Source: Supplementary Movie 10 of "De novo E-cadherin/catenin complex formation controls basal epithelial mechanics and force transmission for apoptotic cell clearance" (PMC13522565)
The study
The authors film living zebrafish embryos at blastula to gastrula stages, in which some cells are made to die by mosaic expression of the pro-apoptotic protein Bax, and test whether cell-adhesion proteins play a part in how the outer surface epithelium deals with the dying cells.

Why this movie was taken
It compares an embryo injected with DECMA-1, an antibody against the extracellular part of E-cadherin (right, "DECMA injected"), with a control embryo, injected with DMEM medium according to the paper (left). Injection was into the blastula cap at dome stage (about 4.5 h post fertilization), just before imaging. Top row: surface epithelium; bottom row: embryo interior. Cyan is Lifeact-GFP (F-actin), expressed throughout the embryo; red is the membrane marker Lyn-tdTomato, co-injected with Bax to mark the targeted cells. Confocal imaging; each embryo has its own clock (h:min:s), running to about 2 h 15 min. Scale bar 50 µm.

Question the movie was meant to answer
Does acutely blocking E-cadherin change what happens to the red cells over time, in the epithelium and in the interior?

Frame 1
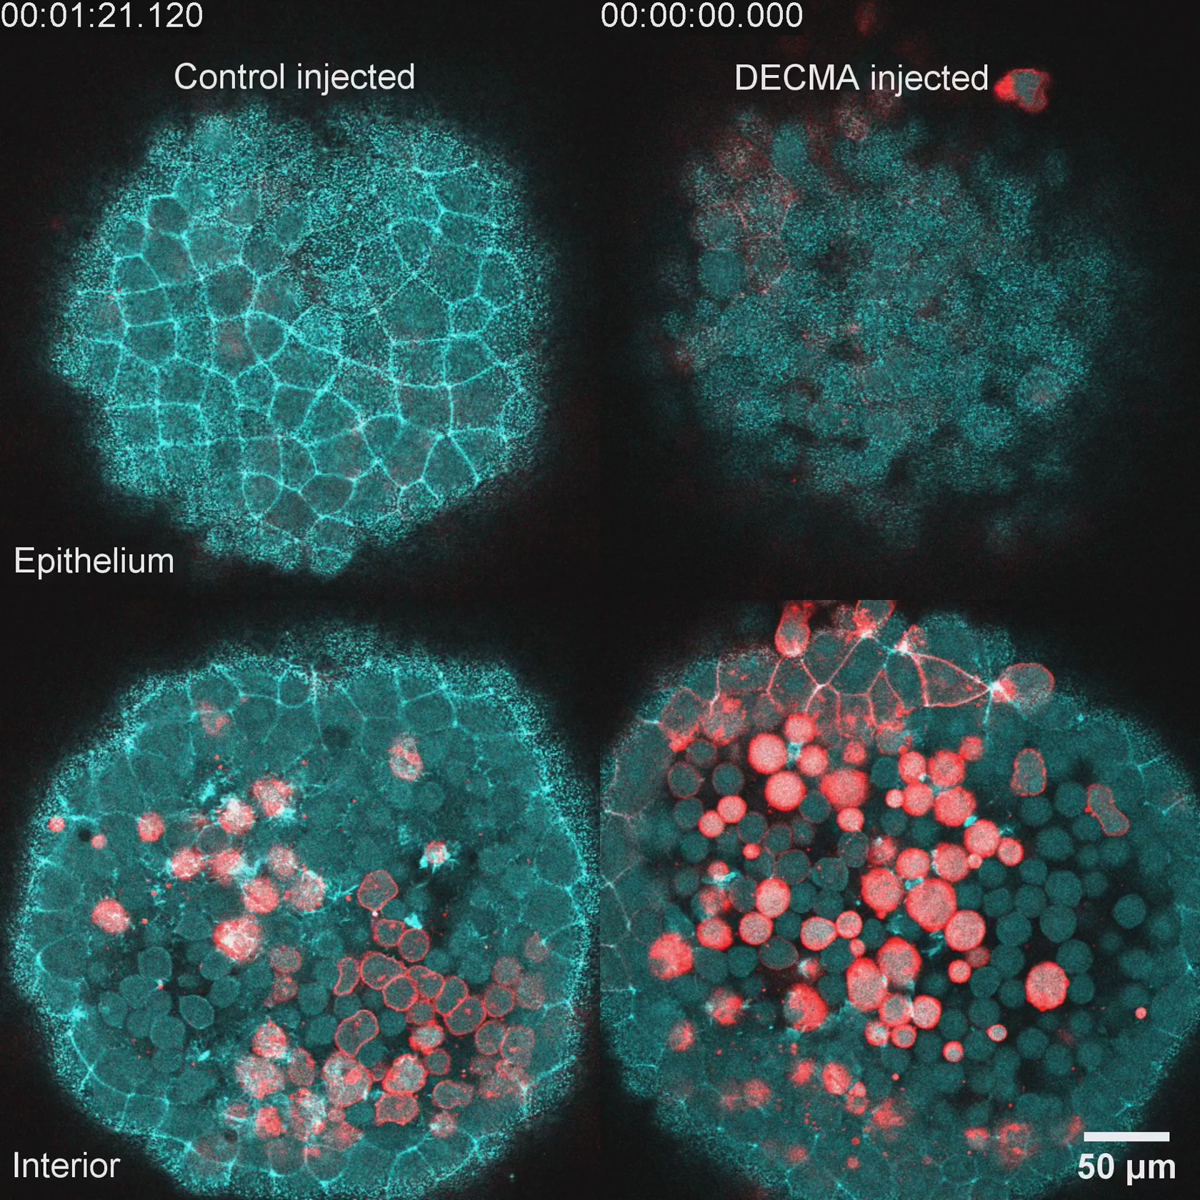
The surface epithelium of the early zebrafish embryo, the enveloping layer, is a thin sheet sealed by actin-lined junctions over loosely packed deep cells. In other work at these stages, before professional phagocytes exist, this epithelium engulfs dying cells using actin-driven phagocytic cups and arm-like protrusions. E-cadherin holds both layers together. DECMA-1 should weaken its binding, testing whether adhesion also helps handle dying cells.

Targeted cells in both interiors already look mixed in fate. Some keep a thin Lyn-tdTomato outline and are probably still alive; others are rounded, bright throughout or fragmented, as expected of Bax-driven apoptosis, though no death marker confirms it. Lifeact-rich patches lie against several of these bodies, possibly epithelial protrusions touching them.

The control epithelium is a continuous polygonal sheet. The DECMA surface view mostly grazes the apical faces, which carry the fine actin speckle of this epithelium, so it cannot show junction loss; yet toward the edges of the view the cells already look like separate rounded tops with dark gaps between them. Junctions remain visible at that embryo's margin, where rounded Lyn-positive cells bulge outward beside actin-rich points where junctions converge, suggesting extrusion. DECMA deep cells, including unlabelled ones, are spherical and separated by gaps, consistent with adhesion already lost, while control deep cells are more closely packed. Targeted-cell numbers differ at the start, so each embryo is best judged against itself.

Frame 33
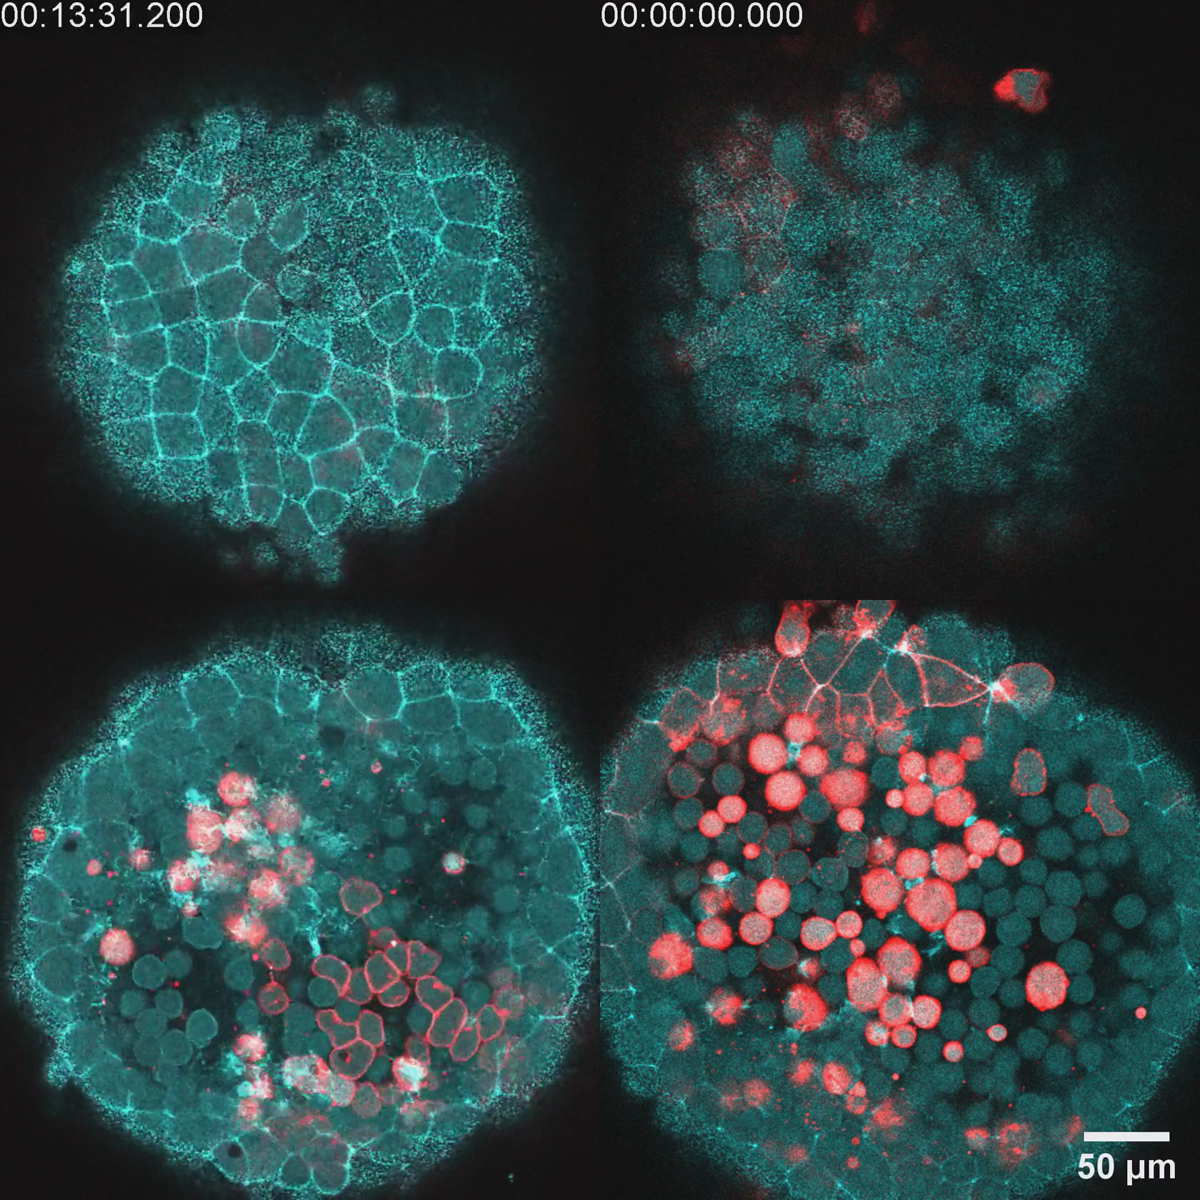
In the control embryo, about 12 minutes on, the Lyn-bright, probably dying cells have drawn into a somewhat tighter group. Lifeact-rich patches now fill more of the space between them, and an actin-rich, arm-like process lies beside the group. Epithelial protrusions that push, as described in other work at these stages, could explain this, but deep-cell movement or bodies shifting through the optical plane could too, and no engulfment is clear yet. The thinly outlined targeted cells behave differently: their rounded profiles have become angular, with flattened shared borders, consistent with live cells that still adhere. The epithelium above keeps its junctional actin network.

The DECMA embryo's clock still reads zero, so it offers no response to compare yet. One earlier inference needs weakening: unlabelled control deep cells now also look round and separated by gaps in places, so roundness and spacing alone do not show that DECMA has removed adhesion.

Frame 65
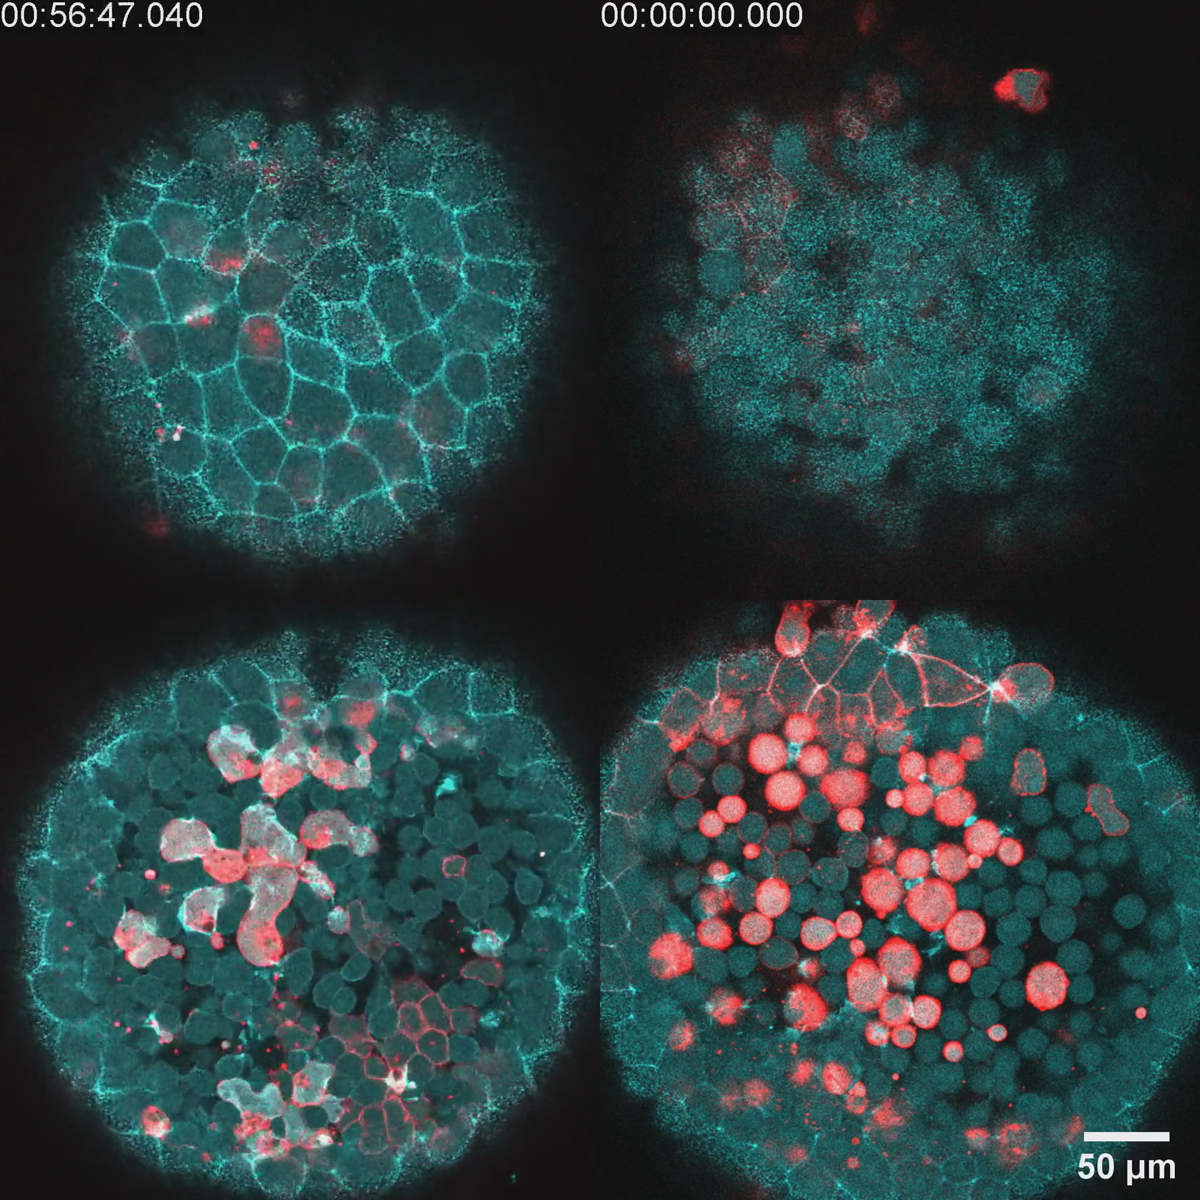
The Lyn-bright control cells reshape together instead of breaking up. They first gather into an irregular, continuous cluster, then lengthen into smooth, lobed and bent bodies joined end to end; by about 57 minutes the cluster has split into separate groups. The group near the opposite margin becomes similarly lobed. This weakens my call that they are mostly dying corpses: corpses usually shrink and fragment, so some may be live, contractile cells adhering to one another, or dying cells being deformed by their neighbours. Lifeact stays high in and around them, but the driving force is unclear.

Late in the interval, Lyn patches appear within the outlines of several control surface cells, whose junctional network stays intact. Epithelial uptake would fit, but so would material pressed up beneath the sheet; no cup closing is visible. Thinly outlined targeted cells keep their polygonal contacts, as live cells would.

The DECMA embryo remains at time zero, so there is still no comparison.

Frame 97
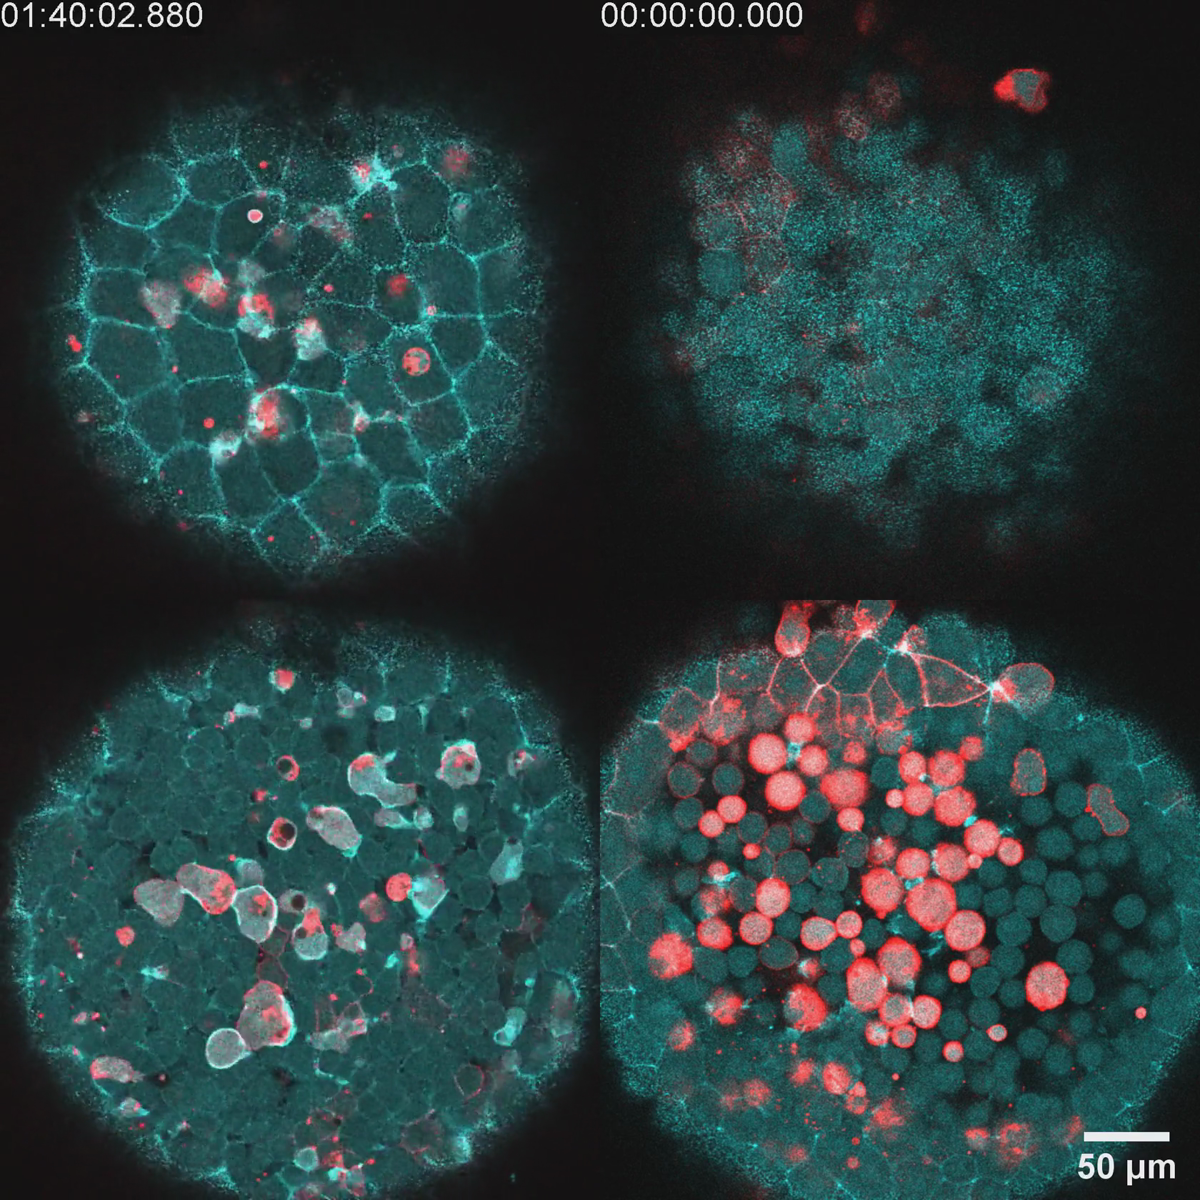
The control cluster now comes apart. Its Lyn-bright bodies stay joined through narrowing necks for roughly half an hour, then separate by about 93 minutes into rounder bodies, many with a sharp Lifeact rim. Dark, rounded vacuoles appear among them, and some end up inside Lyn-rich rings. This late fragmentation and vacuolation revives apoptosis as the likely fate, so I leaned too far toward live cells last time. The rims could be the bodies' own contracting cortex or actin from a neighbour engulfing them.

The surface epithelium now engages this material. From about 85 minutes Lyn-rich bodies press up at the corners and borders of its cells, capped by Lifeact-rich patches and crescents, as open phagocytic cups would look. Compact round bodies also lie within cell outlines, away from junctions and without actin coats. They resemble phagosomes, strengthening the case for uptake, though no single cup is followed through closure. The sheet keeps its junctions while its cells broaden, and the deep cells beneath pack more tightly, as expected in epiboly. Fewer thinly outlined targeted cells remain, perhaps having moved out of plane.

The DECMA embryo is still at time zero.

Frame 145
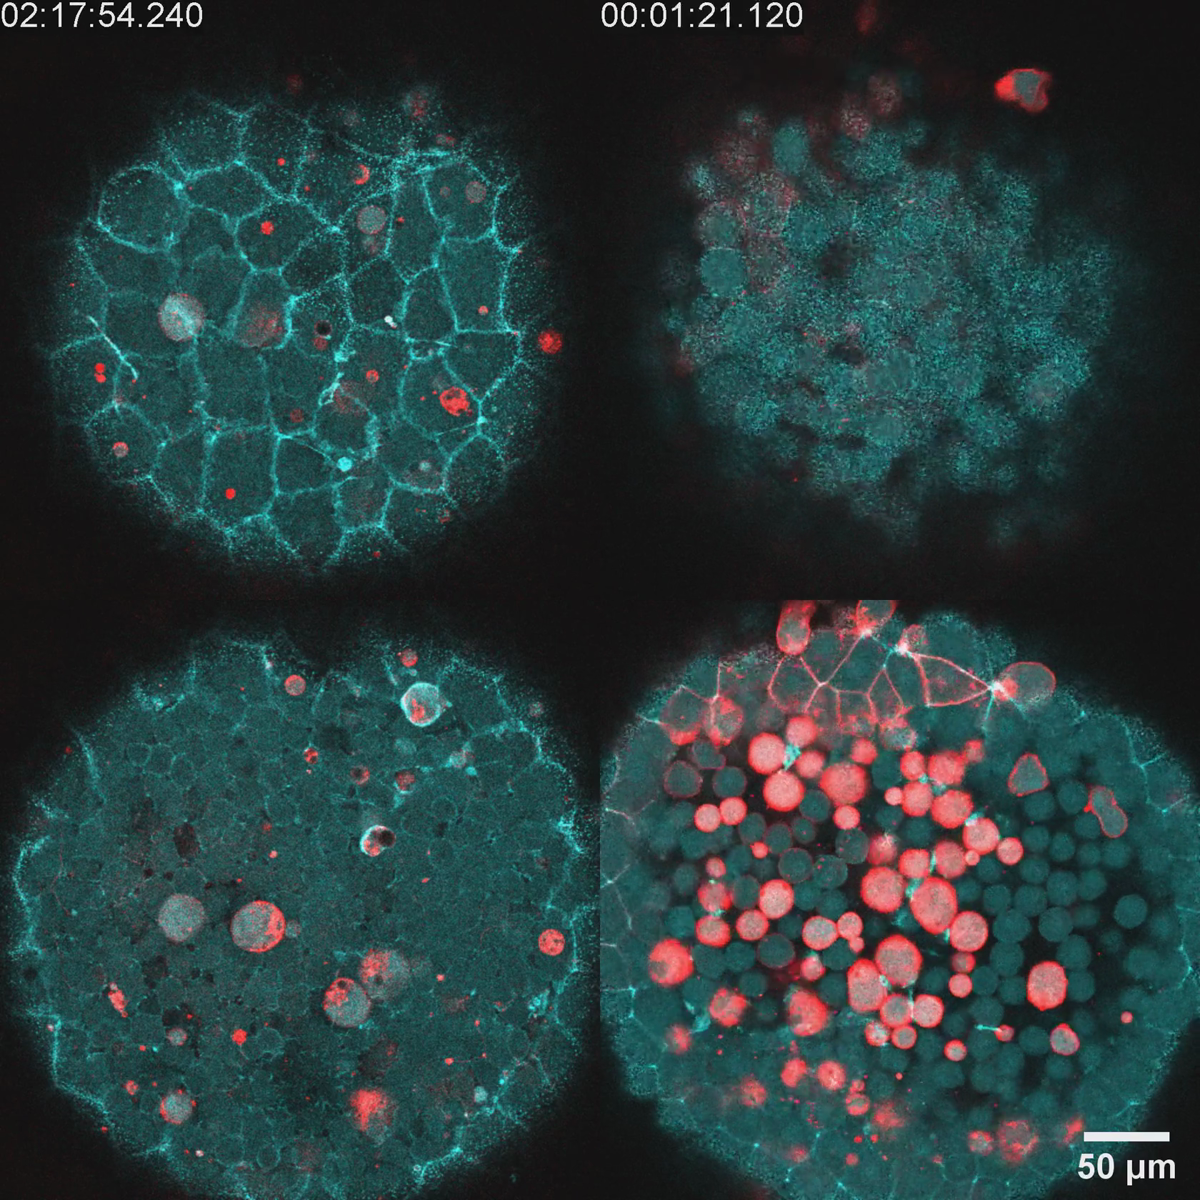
The control embryo finishes with far fewer dying bodies among the deep cells, and many of those left have become smooth spheres. Up to about 110 minutes joined, lobed bodies still carry a sharp Lifeact rim; by about 120 minutes several have separated, rounded up and lost it, with Lyn-tdTomato gathered into internal patches. The same change shows in the epithelium: one Lyn-rich body still hazy with Lifeact at about 110 minutes is a smooth oval without an actin coat by about 114 minutes. Phagosomes typically shed their actin coat after closing, so this fits completed uptake, but a corpse whose own cortex collapses would look similar. Bodies nearer the margin keep actin rims or crescents, some beside a dark vacuole.

The largest spheres occupy the same lateral positions in both planes, so they probably span the epithelium and the space beneath, as inward-bulging phagosomes could. The sheet stays sealed, and deep cells pack tightly below.

The DECMA embryo now starts. Over 81 seconds, its deep cells stay round and separated, a few targeted cells change shape, and small actin-rich patches and a thin process shift between bodies. That is too brief to judge clearance.

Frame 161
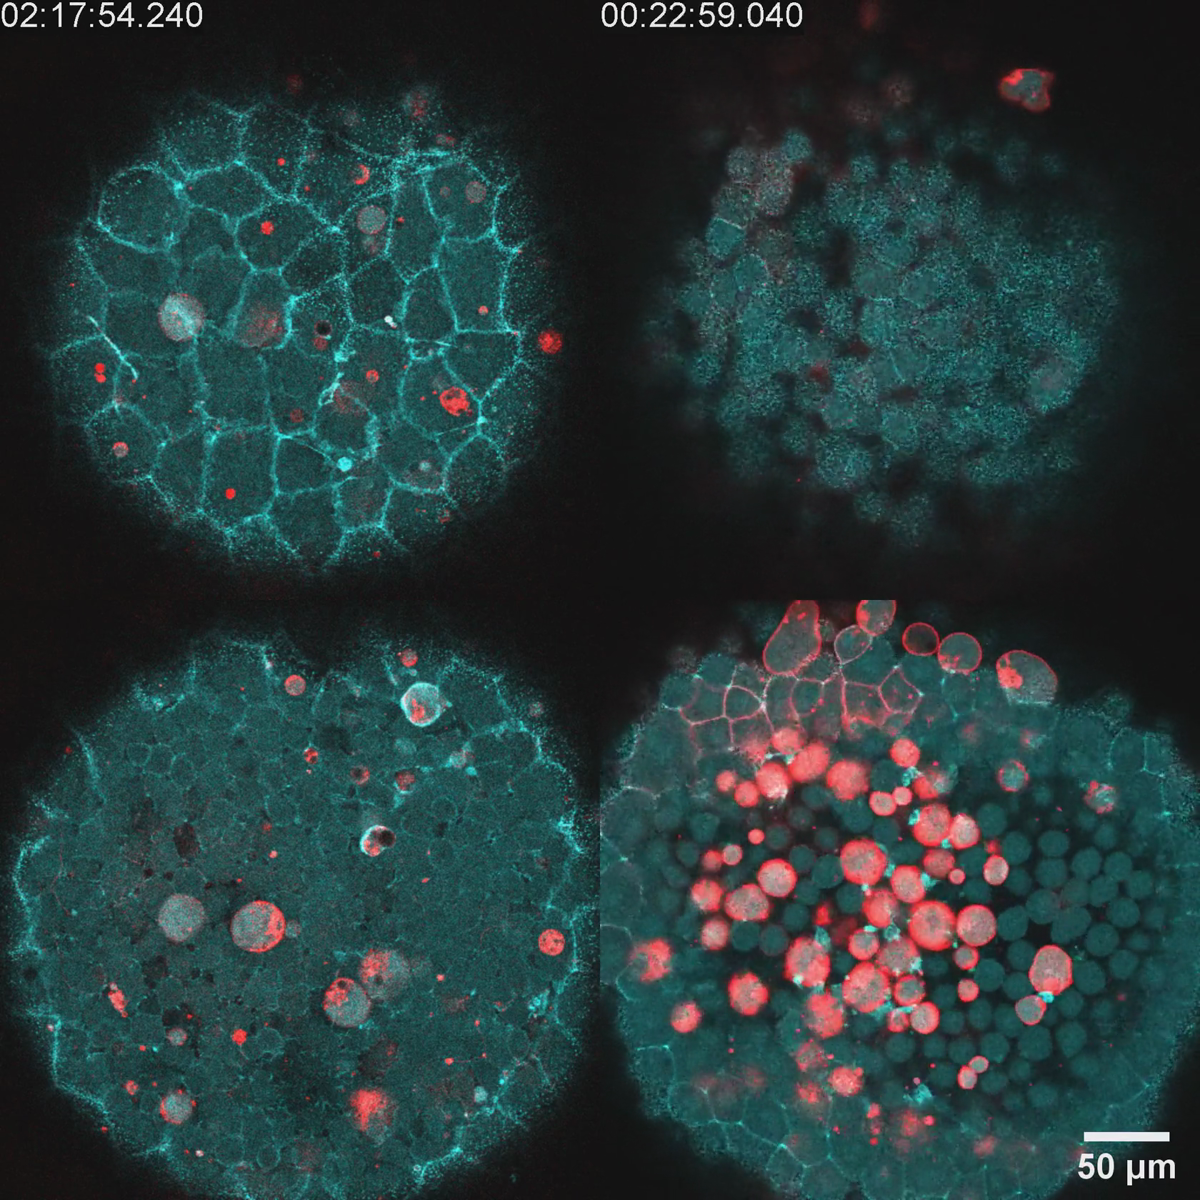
The DECMA-1 embryo's epithelium can still squeeze out a targeted cell. At the margin, a triangular Lyn-positive cell between actin-rich vertices shrinks over about 10 minutes, its Lifeact and Lyn signals concentrating into a compact patch. By 23 minutes that patch has faded, rounded bodies sit outside, and neighbouring junctions remain continuous. This fits actomyosin-driven extrusion, so the antibody has not abolished junctional contraction here, perhaps because tight junctions or incomplete blockade preserve it.

The interior responds differently: Lyn-bright bodies remain mostly smooth spheres, and Lifeact-rich patches multiply between them without visibly deforming or enclosing them. Actin-rich processes may therefore still form but grip poorly, though the patches could also be cell fragments. Two thinly outlined targeted cells shrink, and their Lyn becomes patchy, consistent with apoptosis or movement out of plane.

Deep cells stay separated, without the angular contacts controls had gained by 13 minutes. Dark clefts widen in the surface view, from doming cells or a shifted plane. The control panel is now frozen.

